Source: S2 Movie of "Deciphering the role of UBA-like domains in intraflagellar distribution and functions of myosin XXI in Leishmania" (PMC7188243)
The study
The authors express GFP-tagged full-length or truncated myosin XXI (Myo21), an actin-based motor, in Leishmania donovani promastigotes, the flagellated insect-stage form. They ask what the two ubiquitin-associated (UBA)-like domains in the Myo21 tail do. The cells also keep their own endogenous Myo21.

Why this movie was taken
It is part of the motility measurements. The file itself has no descriptive caption; from the order in which the text cites the movies, it shows live promastigotes expressing Myo21ΔUBAs-GFP (Myo21 lacking both UBA-like domains), while S1 Movie shows the full-length Myo21-GFP control. Single greyscale panel of many cells in one field, apparently transmitted light; no fluorescent marker is displayed. The methods describe 30 s time-lapse movies with a 40X objective, used for tracking individual cells, and separate 100 frames-per-second videos for swimming analysis; which of these this file is, and its playback speed, are not stated. No clock or scale bar is visible in the frames supplied.

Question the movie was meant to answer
How do these cells move, along what paths and how fast?

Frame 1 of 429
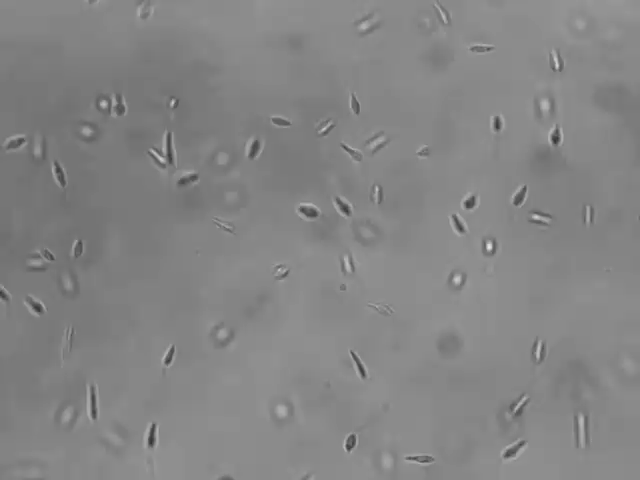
These are *Leishmania donovani* promastigotes, each a spindle-shaped cell held in form by a corset of microtubules under its membrane, with one flagellum emerging from a pocket at the anterior end. From other work, dynein motors slide the doublets of the 9+2 axoneme, which is stiffened by a paraflagellar rod. Waves running from tip to base pull the cell flagellum-first, while asymmetric base-to-tip strokes turn it.

Myo21 is not thought to power this beat. As an actin-based motor, it is needed to assemble a full-length flagellum, so altered Myo21 would affect swimming indirectly, through flagellar length or structure. These cells probably carry Myo21 lacking its UBA-like domains alongside the endogenous motor, so any defect would have to arise despite normal Myo21. The comparison that matters is with the full-length control.

The population is dispersed through the depth of the medium: slender, plump and teardrop-shaped bodies point in many directions, some sharp and others blurred above or below focus, with no shared heading. Some differences in outline come from tilt and focus. A few cells show a faint flagellum, such as the long one on a rounded cell near the lower centre; elsewhere its invisibility does not mean absence. One frame cannot yet tell swimmers from drifters.

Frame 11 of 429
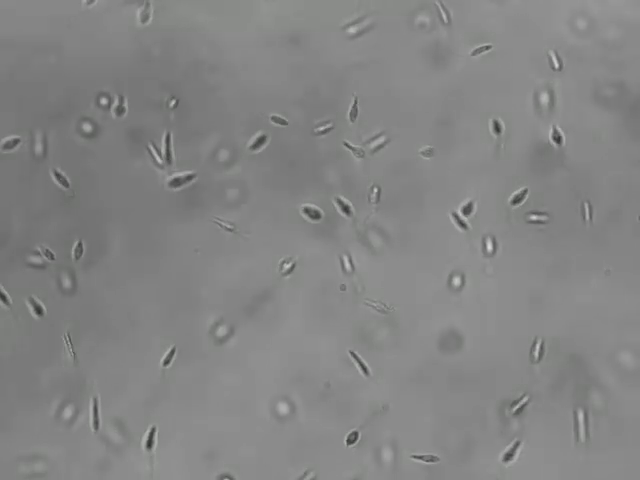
Most promastigotes are turning or wobbling rather than travelling. Several bodies pivot almost on the spot: the plump cell above the centre swings from near-upright to oblique, and the thin cell at the left tilts the other way. Neighbours such as the V-shaped pair barely shift. Because the turns differ between neighbouring cells, bulk flow does not explain them. The tiny fixed specks cannot serve as a flow gauge, since the same specks sit in the same places in the study's other movies and so belong to the optics, not the medium. Asymmetric flagellar strokes probably cause the turns, though rolling and Brownian rotation could add to the smaller changes, and no waveform is resolved.

A minority translate. The slender cell at the lower left slides along its long axis by about a third of a body length, as expected of flagellar propulsion, although its flagellum is too faint to say which end leads. The cell beside the V appears longer, probably by levelling into the focal plane rather than growing.

The frame interval is unknown, so low displacement here does not show that Myo21ΔUBAs slows swimming.

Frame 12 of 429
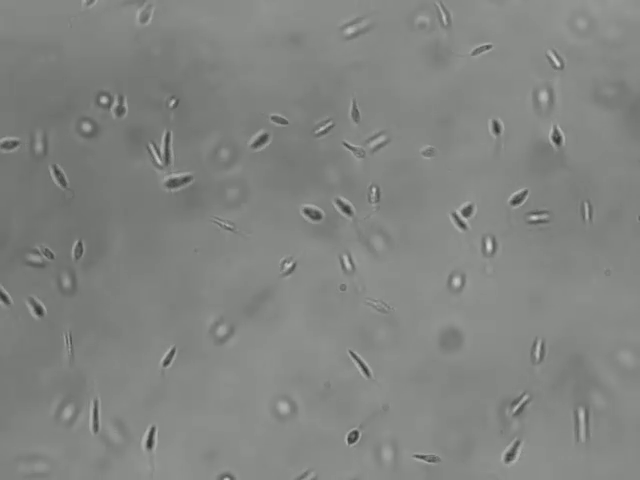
The promastigotes barely travel in this single frame step; the motion that stands out is rotation in place. The thin cell at the left swings back toward upright, undoing part of its earlier tilt, and the cell at the left edge levels out. Such back-and-forth turning suggests wobbling or rolling as the flagellum beats, rather than a sustained turn, although Brownian rotation could contribute. The cell beside the V-shaped pair shifts by only a small fraction of its length.

More flagella can now be made out, probably because the image is sharper, not because they have just extended. One trails from a slender cell at the upper right, and a short length shows at the lower tip of the dark spindle below the centre. The flagellum under a cell near the centre is hooked to one side, a bend consistent with an asymmetric stroke, but one shape cannot give wave direction. Several cells lacking Myo21's UBA-like domains, if this is that line, therefore carry an evident flagellum.

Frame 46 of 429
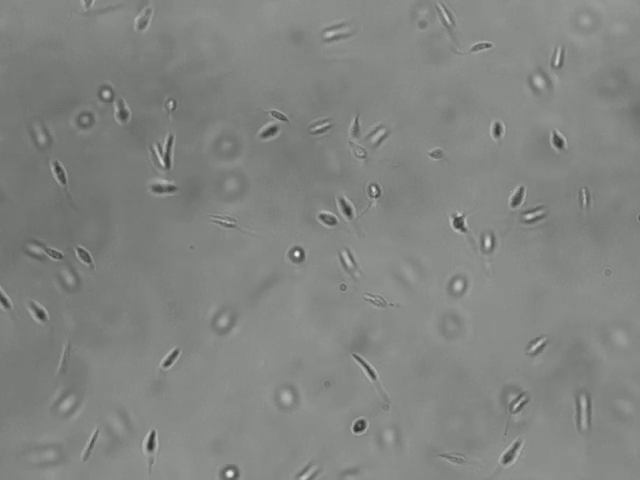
The population still mostly pivots and tumbles, but one promastigote now shows directed swimming. The slender cell at the lower edge advances steadily by about a body length with its faint flagellum leading, as expected if tip-to-base waves pull it. The slender cell at the lower left travels nearly as far while tilting, though its leading end remains unclear. Sharply focused neighbours stay almost in place, so flow does not carry these swimmers. Strongly blurred cells at other depths do creep together toward the upper edge, by about a quarter of a body length, probably in a slow current away from the focal plane, so their travel should not be counted as swimming.

Left of centre, one cell gradually becomes a compact ring with a bright core, probably because it has pitched end-on to the optical axis rather than rounded up. Such out-of-plane turning hides both length and travel. The pair right of centre draws into one star-like outline, more likely overlap or contact than fusion.

Near the lower centre, flagella from two cells seem to converge on one speck, but that speck is fixed in the optics, so it gives no evidence of tip adhesion. The rounded cell creeps toward the long cell while its flagellum fades from view.

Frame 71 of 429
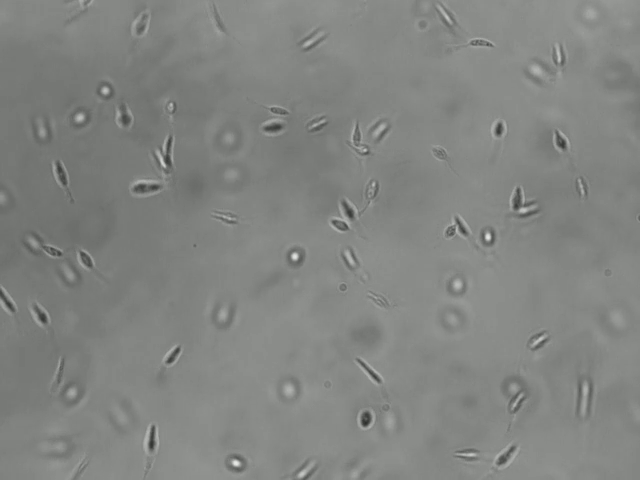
The population still mixes a few swimmers with many cells that mainly wobble or pivot. The lower-left slender promastigote keeps sliding along its long axis for more than half a body length, then fades as it probably swims out of focus. At the upper edge a slender cell enters lengthwise, more of its body coming into the field at each step, with its flagellum pointing ahead of it, consistent with flagellum-first swimming. The cell beside the V-shaped pair travels about half its length while tilting and levelling again, so its path is not simply straight.

The star-like outline right of centre resolves into a small oval cell and a slender one, which argues against fusion and supports overlap or brief contact. Near the centre, a ring-like cell lengthens into an oval as it probably tips into the focal plane.

The long slender cell near the lower centre stays close to where it was. Its flagellum crosses a speck that lies in the optics, so nothing visible anchors the tip; slow or ineffective swimming explains its lack of travel at least as well as adhesion to a surface.

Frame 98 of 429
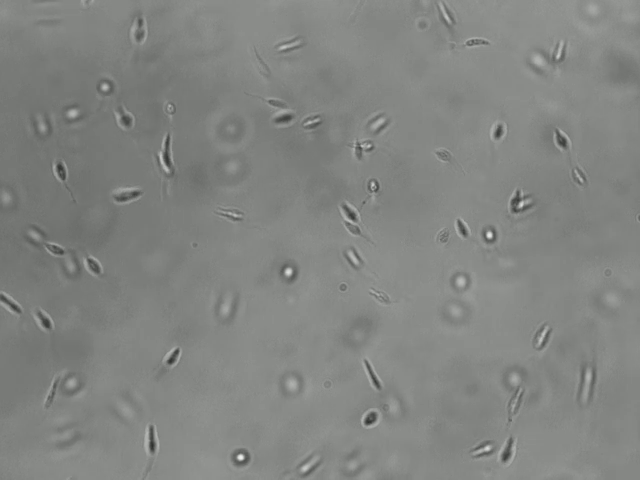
The slender promastigote that came in at the upper edge is actively swimming. It covers about two body lengths, setting off in the direction its flagellum pointed, so merely rising into focus does not explain it. Its body levels and then steepens as it goes, so the route bends. This fits tip-to-base waves pulling a cell whose heading is repeatedly changed by rolling or uneven strokes. The plump cell beside the V-shaped pair moves farther from it, by about half its length, rocking as it goes.

Most others still only reorient. Near the centre, an oval cell shortens abruptly to a ring while its bent flagellum stays visible, as expected from pitching end-on. The former star-like pair is now clearly apart, further evidence against fusion.

The long cell near the lower centre pivots mainly by swinging its far end, while its flagellar end shifts little, and the flagellum fades from view. Uneven strokes could turn it this way, as could a flagellum held at a surface, but no anchor is visible.

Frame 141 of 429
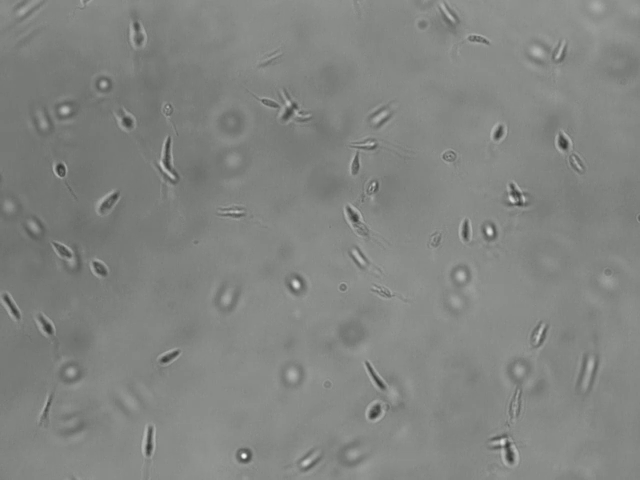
A beating flagellum does not guarantee travel here. The small promastigote just below the centre keeps its body almost in place while its flagellum passes through hooked, S-shaped and straighter forms. Its strokes may cancel, or something may hold the cell, but the sampling cannot give wave direction.

Other cells do move. In the upper centre, the swimmer that entered at the upper edge advances more than a body length into a group of three cells, until it overlaps the dark oval one. Its flagellum pointed ahead when it entered, so the thin extension now trailing is more likely its tapered posterior end than a flagellum, and the run still fits flagellum-first swimming. At the right, the lower of two cells closes on its neighbour along the fine flagellum-like line between them.

Two cells at the lower right come to overlap, while a pair right of centre stays overlapped and only changes angle, from a wedge to a cross. Overlap in depth and adhesion cannot be told apart.

The long cell near the lower centre now shifts mainly at its flagellar end, reversing the earlier pivot, so a flagellum held fixed at its tip becomes less likely.

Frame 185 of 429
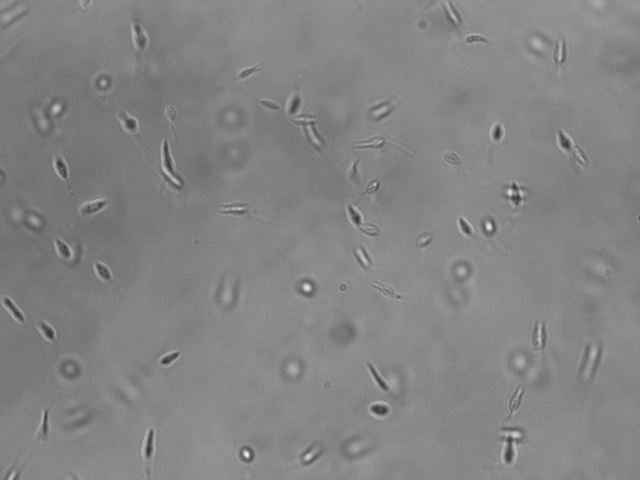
Two promastigotes swim on opposite headings here while most combine slow progress with continual reorientation. The swimmer that had reached the upper-centre group passes across the dark oval cell and emerges on the far side as a long slender body, a body length or more farther on its original heading; crossing without stopping suggests the two lay at different depths. A second slender cell in the upper centre travels about a body length the other way and sharpens as it nears focus. The small cell with the visible flagellum at the group's edge stays put. The plump cell on the left rocks between oblique and level while moving leftward by over half its length.

Right of centre, a small faint cell also creeps leftward while turning, whereas an end-on cell near the centre shifts the opposite way; one shared current cannot explain these paths, though strongly blurred cells keep drifting slowly toward the upper edge. At the far left, a round outline lengthens abruptly into a spindle with its flagellum still visible, fitting pitch into the focal plane rather than growth.

The right-hand pair closes until it overlaps, and the lower-right pair stays together. Adhesion and overlap in depth remain indistinguishable.

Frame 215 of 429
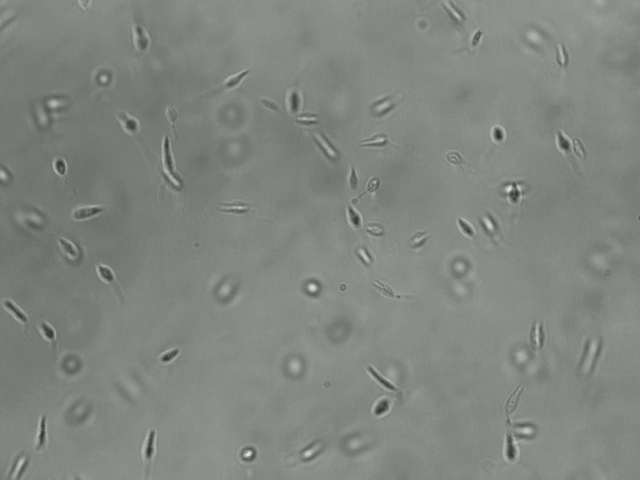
The flagella carry two promastigotes forward on opposite headings. The slender cell at the upper centre glides steadily for about half a body length along its axis, toward the side where its long flagellum now shows clearly. That fits tip-to-base waves in a cell that, if this is the ΔUBAs line, retains a long flagellum; the wave itself is not resolved. The swimmer that crossed the upper-centre group slides clear of it and gains most of another body length on the heading it has held since entering at the upper edge.

Turning still dominates elsewhere. The small cell near the upper right swings progressively from nearly level to steep with little travel, suggesting a sustained turn, whereas the plump cell on the left rocks back and forth and gains little ground. Near the centre, a small oval cell holds position while its flagellum straightens.

Some apparent contacts loosen. The right-hand pair parts partly, and at the lower right a defocused cell shifts off the dark one. Overlap in depth or weak contact now explains these better than firm adhesion.

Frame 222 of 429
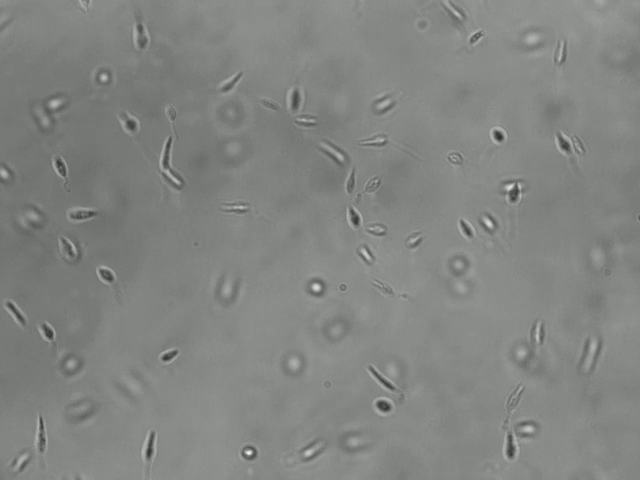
The promastigotes mostly rock and roll about nearly fixed positions over this short interval, with little net travel. The plump cell on the left tips from level to oblique and back, ending only slightly farther left, and the spindle near the lower-left edge leans, then straightens. Such reversals fit bodies wobbling against the flagellar beat; because several poses change abruptly in the last step, the beat is probably undersampled. The small cell near the upper right has swung partly back toward level, so my earlier reading of a sustained turn is weakened.

Flagella move without carrying every cell along. Below the centre, the small cell's flagellum goes from straight to curled at its end while the body stays put, again suggesting cancelling strokes or a held cell. The slender upper-centre cell edges forward a little as its flagellum fades, probably out of focus. Near the lower centre, the dark oval cell suddenly becomes rounder and smaller in profile, most likely by pitching end-on, since a real shape change would be implausibly quick.

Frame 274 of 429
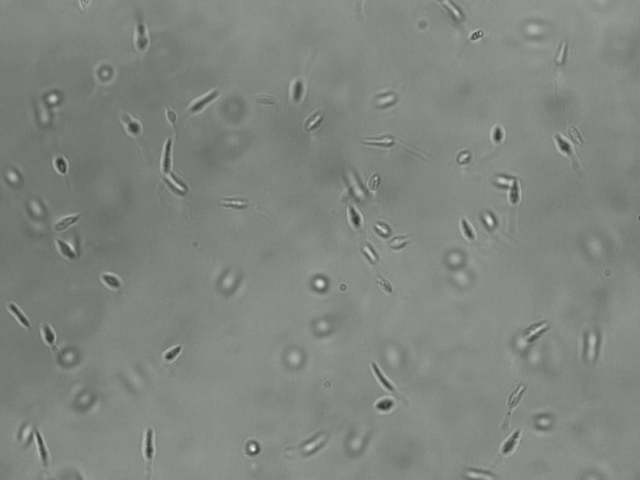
The flagella drive a few slow, gently curving runs while most promastigotes stay put. The slender cell left of the upper centre, the one that showed its flagellum ahead, advances along its axis by about a body length, steadily and without reversing, so propulsion fits better than jitter; it also looks longer, probably from levelling into focus. The bright cell above the centre, the swimmer that crossed the upper-centre group, goes somewhat farther in nearly the opposite direction, steepening until it overlaps a thin neighbour. No single current could carry both, although strongly blurred cells at other depths keep drifting together toward the upper edge. The plump cell on the left gains about half a length.

Turning can also be sustained: the right-hand spindle near a defocused cell swings progressively from upright to strongly oblique with little travel, perhaps through asymmetric strokes.

Near the lower centre, the dark oval cell lengthens again, supporting reversible pitch rather than shape change. Beside it, the long cell's curled flagellum tip straightens or leaves focus as its body steepens in place. The small cell below the centre also stays put while its flagellum uncurls, then fades, so flagellar movement still does not guarantee progress.

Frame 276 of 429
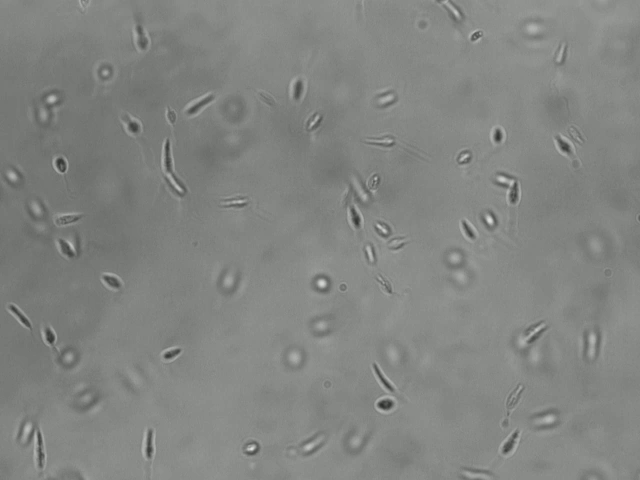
The promastigotes beat and wobble in place over this very short interval, and their flagella change shape far more than their bodies travel. The plump cell on the left and the small dark cell in the lower-left interior both tilt toward level, while the thin cell at the upper left-centre tilts away from it. The changes come together in the last step, after almost none before it, which probably reflects repeated or sparse sampling rather than a synchronised burst of beating.

At the upper right, a cell's flagellum goes from nearly straight to wavy while its body barely moves. The two-cell group below it includes a spindle whose flagellum now ends in a compact loop or knob, and the lower-right slender cell's broad terminal loop also tightens. A curling tip seen partly end-on would explain both, though a swelling remains possible.

The small cell below the centre shows a hooked flagellum again, so its earlier fading was probably loss of focus. The body again stays put.

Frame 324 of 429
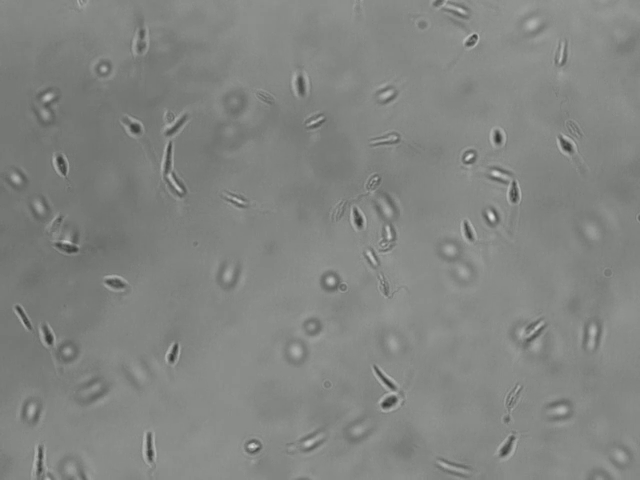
The promastigotes' flagella still support a few slow runs in a population that mostly turns in place. The slender cell left of the upper centre travels steadily along its axis for about a body length until it overlaps the small cell above the V-shaped pair. It keeps the heading on which its flagellum showed ahead in the upper centre, so flagellum-first propulsion is the likely cause, although the flagellum is hard to see here. Another advances well into the field from the lower edge; which of its ends leads is unclear.

Elsewhere strokes mostly turn cells. The small dark cell in the lower-left interior swings from nearly level to steep, rocking on the way, while the far-left ring-like cell lengthens with its flagellum still visible, again fitting pitch. Below the centre, the small cell's flagellum passes from hooked to wavy without moving its body far.

The terminal knob on the upper-right spindle gives way to a plain, nearly straight flagellum, supporting a transient curl there. The lower-right cell's persists although its body barely moves, so a stable loop or swelling is now more plausible for that cell. Whether either relates to Myo21ΔUBAs requires the control.

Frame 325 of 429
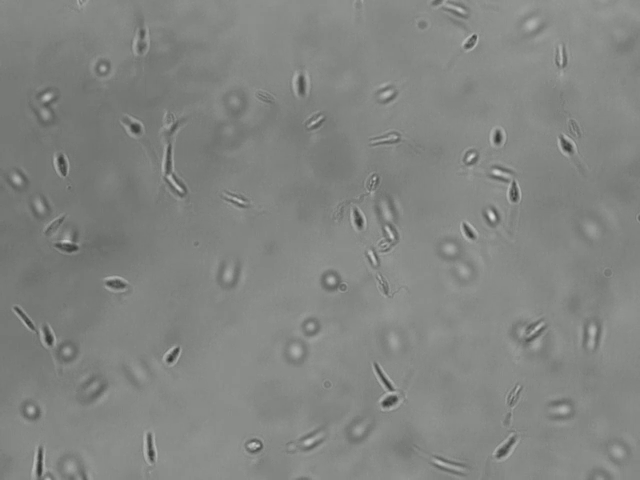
The promastigotes mainly rock and roll about their positions in this single step, with almost no net travel. The small dark cell in the lower-left interior swings partly back from steep to oblique, and the dark spindle right of centre tilts further. These pose changes fit beat-driven wobble, with Brownian rotation possible.

The lower-right slender cell gives the most useful evidence: the compact knob on its flagellum becomes a longer, paler paddle while the body stays put. That weakens my reading of a fixed, rounded swelling. A curled tip turning or partly opening would explain it better, although a flattened expansion seen from another angle remains possible.

At the lower edge, a slender cell now shows a long flagellum on the end pointing into the field, and its body shifts slightly that way. This is consistent with flagellum-first swimming, but one small step cannot establish it. The flagellum probably came into focus rather than grew.

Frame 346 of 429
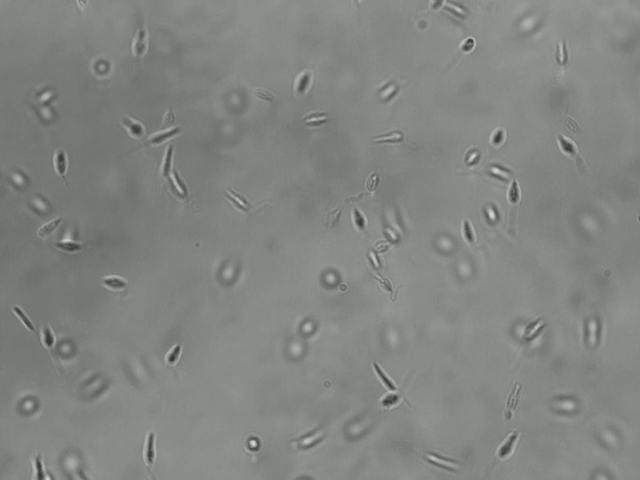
The flagellum is probably pulling the slender promastigote above the V-shaped pair. After overlapping the small cell, it slides clear by roughly half a body length, darkening as it comes into focus and levels beside the teardrop-shaped cell. A faint flagellum extends ahead of it again, as it did when this cell crossed the upper centre. The lower-edge cell also advances about a quarter of its length toward the side that showed its flagellum, supporting flagellum-first swimming although the flagellum has since faded.

Other cells only turn. The dark spindle right of centre reverses its tilt and swings progressively toward upright, so its last turn was part of a rocking motion. Below the centre, the small cell's flagellum hooks while its body hardly moves.

At the lower right, the paddle narrows to a small dark knob as the gap to the lengthening body closes. Such rapid change favours a moving curl or a tilting flagellum over a fixed swelling; shortening by disassembly is unlikely.

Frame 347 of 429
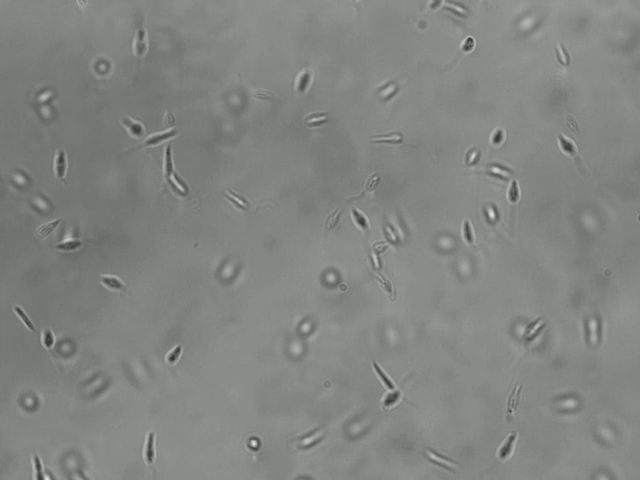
The promastigotes bend their flagella and rock their bodies in this single step, with little travel. The small cell below the centre is the clearest case: its flagellum goes from an open hook with a free end to a narrow hairpin lying almost against itself, while the body hardly shifts. Dynein-driven bending is the likely cause. Because the folded flagellum now looks like a short blunt paddle, it shows how a curl could mimic a swelling. The lower-right cell's dark knob also fades to a pale smudge in the same step, which supports a curl or tilt there too, though its path is not resolved.

Elsewhere, the plump cell near the lower centre tips to a steeper angle as the flagella beside it change shape, and the upper-right spindle swings from upright to oblique. The slender cell above the V-shaped pair edges only slightly toward its flagellum, consistent with slow flagellum-first swimming.

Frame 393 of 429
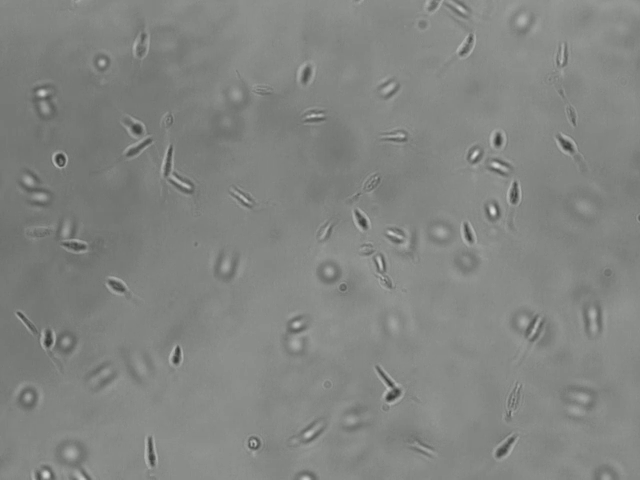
The flagella continue to pull two slow swimmers. The slender promastigote above the V-shaped pair covers roughly another two-thirds of a body length along the line of its visible leading flagellum, while its body steepens. This longer run strengthens the case for flagellum-first swimming on a curving path. The lower-edge cell also gains about half its length in the direction its flagellum pointed earlier.

Most others reorient. The upright spindle at the far left shortens progressively to a ring, whereas the compact cell at the upper right lengthens with its flagellum still visible; both fit pitch out of or into the focal plane.

Below the centre, the small cell's folded flagellum opens into a wavy, free-ended filament and keeps changing shape, confirming that its hairpin was transient. The body tilts but gains no ground. The lower-right cell's terminal knob keeps varying yet never fully opens, so a persistent curl or a short, altered tip remains possible; the control is needed to link it to Myo21ΔUBAs.

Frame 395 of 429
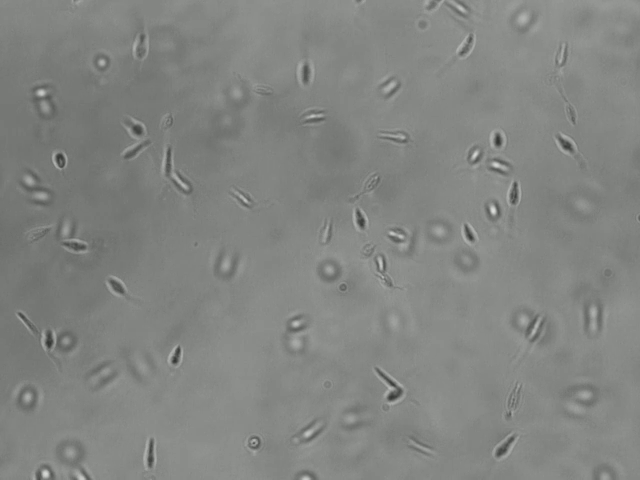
The promastigotes rock and roll almost in place over this very short interval, with no clear net travel. Right of the centre, a small pale cell swings from nearly level to oblique, and the slender cell to its left tips closer to upright. At the far left, a faint cell turns oblique and sharpens while the ring-like cell beyond the V-shaped pair lengthens slightly, fitting small changes in pitch and depth. Beat-driven wobble probably explains most of this, with Brownian rotation contributing.

The lower cell of the close pair right of centre shows a clearer flagellum with a bent free end, yet its body hardly shifts. The swimmer above the V-shaped pair also gains little ground as its leading flagellum fades, more likely leaving focus than shortening.

Near the lower centre, the long cell and dark oval cell remain in contact or overlap while the oval one tilts. The lower-right cell's terminal knob stays compact, leaving curl versus altered tip unresolved.

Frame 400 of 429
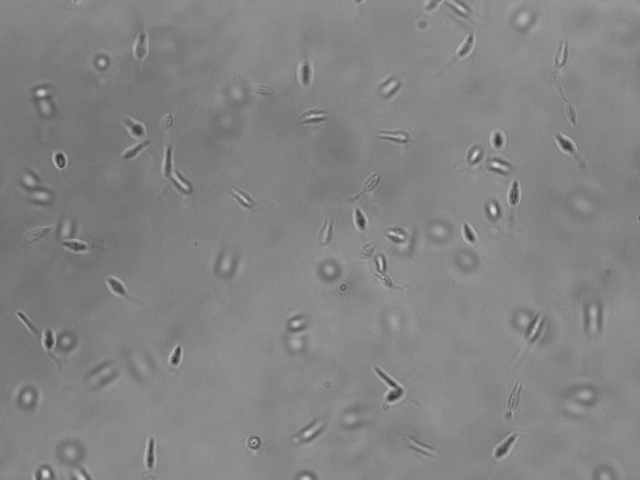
The promastigotes show no detectable change here: bodies, flagellar bends and even the blurred out-of-focus cells keep the same positions and shapes. This is unlikely to be a real pause in beating. Live cells suspended in medium would still jitter and rotate by Brownian motion, and a whole population would not stop together, so the movie is probably repeating one recorded image.

That strengthens the earlier suspicion that poses change in sudden steps because images are held and then replaced, not because beating comes in synchronised bursts. It also means that one frame step may span much more real time than it appears to, probably including several beats. The abrupt hairpin and knob changes I described therefore show that the flagella bend, but not how fast. Swimming speed and beat frequency cannot be read from frame counts, and this still interval says nothing about whether Myo21ΔUBAs impairs motility.

